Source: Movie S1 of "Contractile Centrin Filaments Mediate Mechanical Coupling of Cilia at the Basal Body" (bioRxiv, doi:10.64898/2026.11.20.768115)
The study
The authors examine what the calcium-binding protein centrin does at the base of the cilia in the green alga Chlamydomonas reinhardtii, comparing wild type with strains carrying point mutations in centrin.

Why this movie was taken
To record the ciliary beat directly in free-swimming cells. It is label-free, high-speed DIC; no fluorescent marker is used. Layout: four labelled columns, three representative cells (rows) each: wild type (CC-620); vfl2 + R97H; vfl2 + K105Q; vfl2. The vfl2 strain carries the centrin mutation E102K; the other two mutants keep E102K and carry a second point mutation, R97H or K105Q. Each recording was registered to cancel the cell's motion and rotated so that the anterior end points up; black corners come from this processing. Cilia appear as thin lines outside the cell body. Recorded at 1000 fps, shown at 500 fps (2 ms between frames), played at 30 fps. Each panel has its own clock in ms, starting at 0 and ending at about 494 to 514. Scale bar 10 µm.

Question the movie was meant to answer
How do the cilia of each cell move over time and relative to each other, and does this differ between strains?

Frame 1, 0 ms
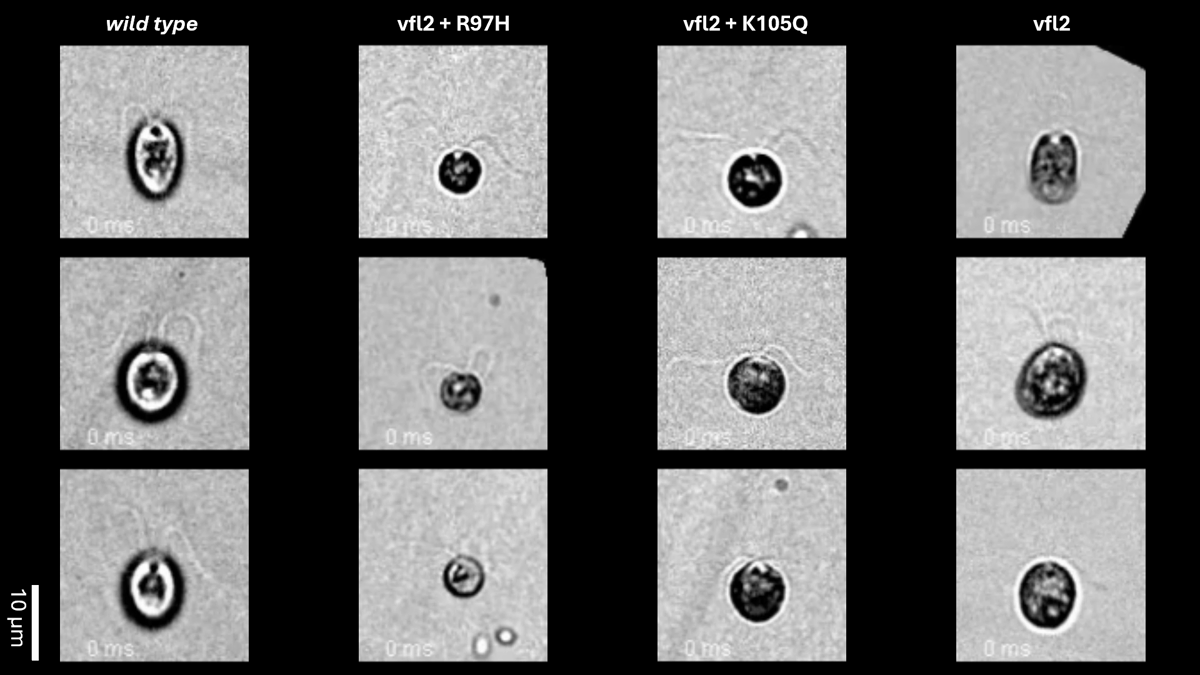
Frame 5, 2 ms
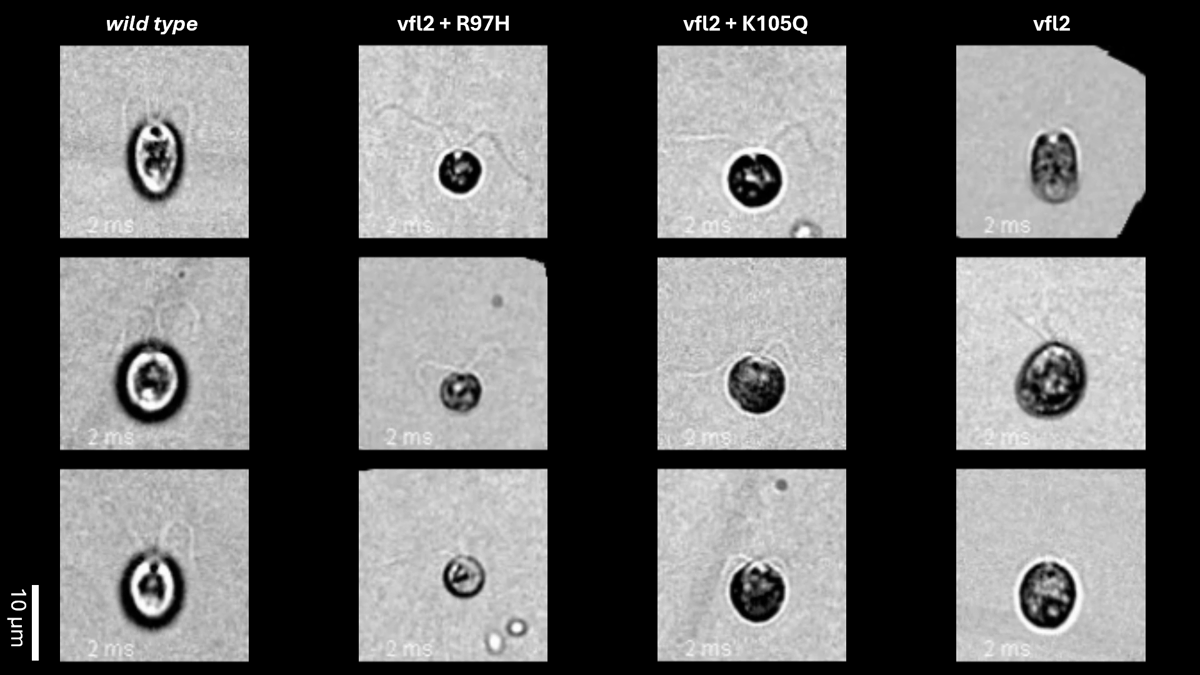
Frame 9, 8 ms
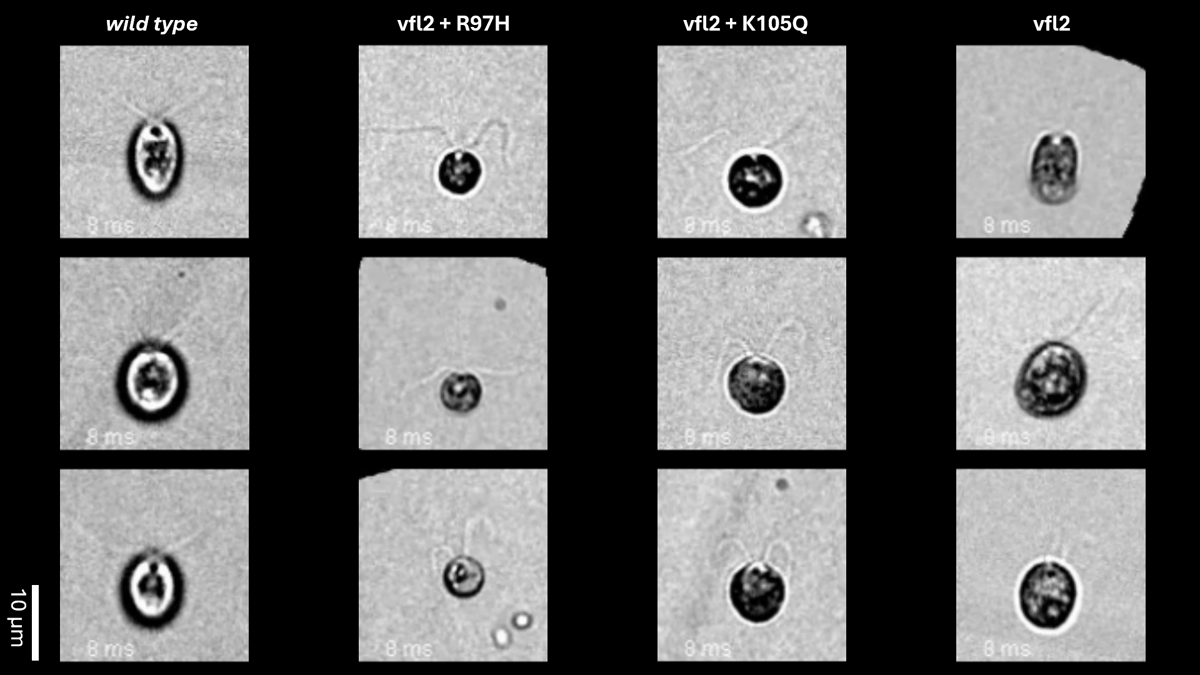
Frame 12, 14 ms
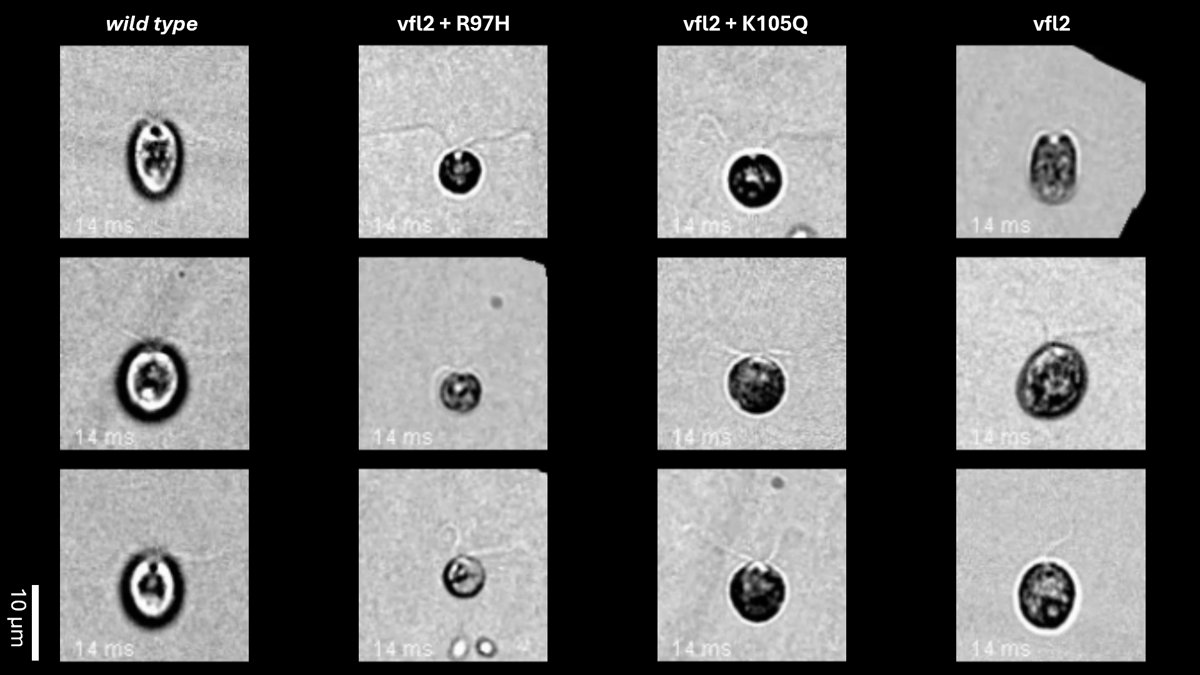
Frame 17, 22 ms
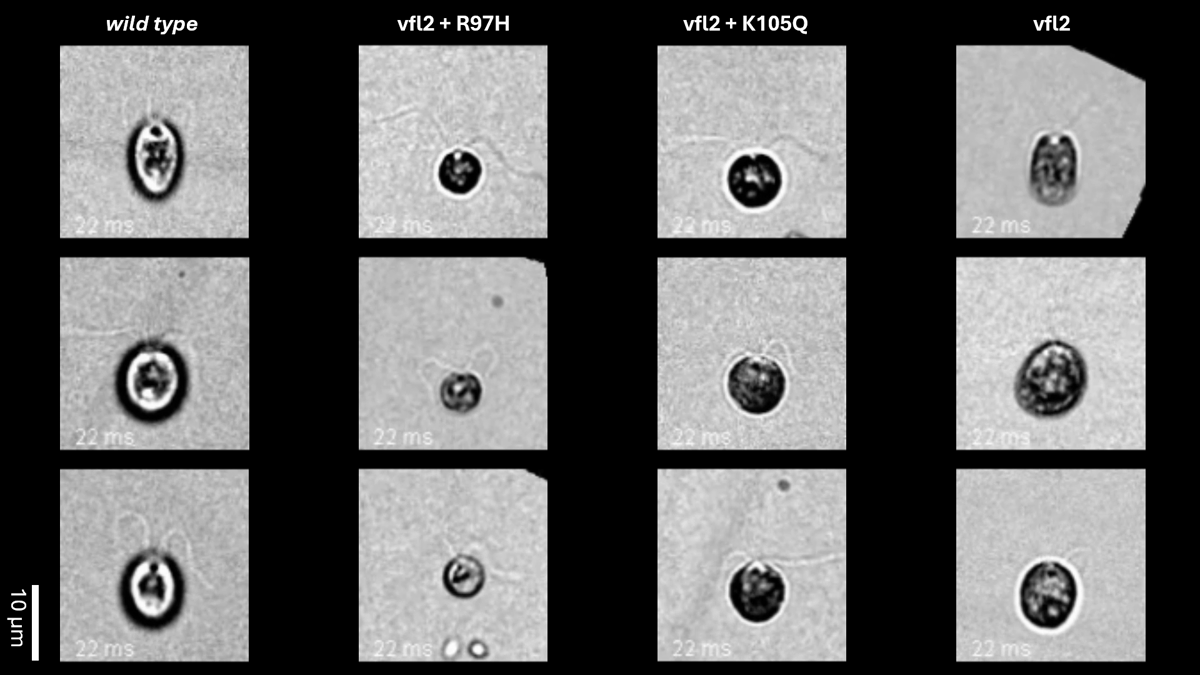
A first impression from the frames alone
The alternating cell swings its body by tens of degrees and pivots without evident net translation. In the anterior-up registered view, the two particles move around the cell from behind it on one side to beside or slightly ahead of it on the other. This is roughly 120 degrees over the recording, judged by eye from the sheets. They stay at nearly the same distance and rotate as a rigid pair. Superimposed on the slow turn, they swing back and forth by about 30-40 degrees between sheets 14-16 ms apart (for example frames 153, 162, 169, and 189, 198, 207). That is compatible with the cell's roughly 26 ms alternating beat. The simplest reading is that the particles are fixed and the body yaws with each alternate stroke, turning net but not advancing. The rocking could itself couple the cilia mechanically and stabilize alternation. The notes recorded alternation here but not this motion.

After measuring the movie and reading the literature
A mutant alga rocks in place while stroking alternately
In one mutant algal cell whose two cilia stroke alternately, the body twists about 40 degrees back and forth in 16 of 18 beats while turning on the spot, and the rocking shrinks in the only two beats when the cilia briefly stroke nearly together.

What cannot be tested comes first. There is one cell and one movie, without raw footage. Whether a surface holds this cell, and whether rocking helps the cilia alternate, cannot be settled here.

A two-ciliated alga normally pulls itself forward with a breaststroke. In the lowest vfl2+R97H cell the strokes mostly alternate. The movie has body motion removed, so the body's response must be read from what seems to circle it.

Two bright particles do so as a rigid pair. In the 64 of 249 frames where the raw-field border could be fitted, it turns with them. So the particles are still and the cell turns. Registration followed the body to about 3 degrees SD, and a 20 degree control was recovered.

The body swings 36.5-45 degrees in 16 of 18 beats, at 38 Hz, on a net turn of 124 degrees. At 17 of 19 yaw maxima the left cilium is upright and the right swept; at 17 of 19 minima the right is raised and the left swept (by eye, unblinded). The exceptions all lie between 86 and 128 ms. There the swing drops to 14 and 20 degrees in two successive beats, and both cilia rise and sweep together at 112-132 ms. This is a single episode, but it is the internal control one would want: nearly joint strokes, little rocking.

The cell pivots about its centre and drifts 0.55 µm in 0.47 s, against about 18 µm at the strain's mean speed. I infer a light hold at a surface. Slow cells exist in the strain, so this is likely, not shown.

Several results limit the claim. Phase wanders by half a cycle or less while rocking stays near full, so swing size is not a fine readout of phase. Turning is uneven. Pipette-held ptx1 cells keep antiphase with under 1 degree of movement, which argues against rocking being required.

Two other mutant cells with a landmark move by 7-10 degrees of bearing per beat; one wild-type cell does not move. All three wild-type bodies, and one vfl2 body, keep an unchanged texture for half a second, although free cells roll at 1-2 Hz. Unequal holding may affect the comparison of strains.

The paper reports phase-locking away from in-phase but not body motion, in Fig. 4, Extended Data Fig. 4 and the passages I read. Slight rocking during slips is known (PMC3973360). This is a well-measured, larger case of a known effect, in one cell.

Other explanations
1. Particles orbit a still cell in ciliary flow. Against: rigid pair, fixed to the raw-field border in all but one of the 16 fits printed. 0.01.
2. Registration error on a round body. Against: residual rotation SD 2.9 deg with a working control; cilia leave from the top throughout. 0.02.
3. Free swimmer with no in-plane progress, for instance pointing partly along the optical axis or with weak thrust. For: slow cells exist in the strain; some texture change. Against: cilia stay in plane, the pivot is the body centre, and alternation alone should not abolish thrust (established low-Reynolds reasoning). 0.2.
4. Rocking causes or stabilises the alternation. For: both fail together once. Against: ptx1 cells on pipettes hold antiphase with below 1 deg displacement, and left-right phase wanders here while rocking is full. Which changes first at 86-116 ms cannot be resolved. 0.12.
5. The quiet interval is a change of hold or focus. Against: all four exceptions to the stroke pattern fall there. One event, so chance is not excluded. 0.07.

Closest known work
Nearest opened: PMC3973360 (passages). In wild-type slips the body is seen to rock back and forth slightly without altering course. Same: loss of in-phase beating rocks the body. Left as new: the swing measured beat by beat (about 40 deg), with alternation as the usual state and the in-phase stroke as the exception, in one centrin mutant cell.
PMC7616080 (passages): ptx1 switches between in-phase and antiphase; notes that departures from locked phase yaw the cell; pipette-held, below 1 deg.
PMC8323821 (passages): reviews rocking restoring synchrony; isolated apparatus.
PMC7017343 (passages): gait review favouring intracellular coupling.
PMC7617974 (passages): free cells roll at 1-2 Hz.
Not openable: PMC3831503 (Geyer 2013, cell-body rocking; title known from the reference list), the most direct precedent, and PMC4868433. Geyer may already contain this measurement for free cells.

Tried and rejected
Background-pattern correlation to test which cells stay still: rejected, since it gave 0.83-0.85 for this panel, which turns by 124 deg. First body-texture run failed for WT row 1 (empty mask); redone with a fixed central disc. Coherence map dominated by body, particles and corner. Ring kymograph too noisy to read beat by beat. Template phases are smoothed by a 25-55 Hz filter, with a weak left signal at 100-115 ms and unreliable ends; replaced as main evidence by the unblinded by-eye count at every yaw turning point.

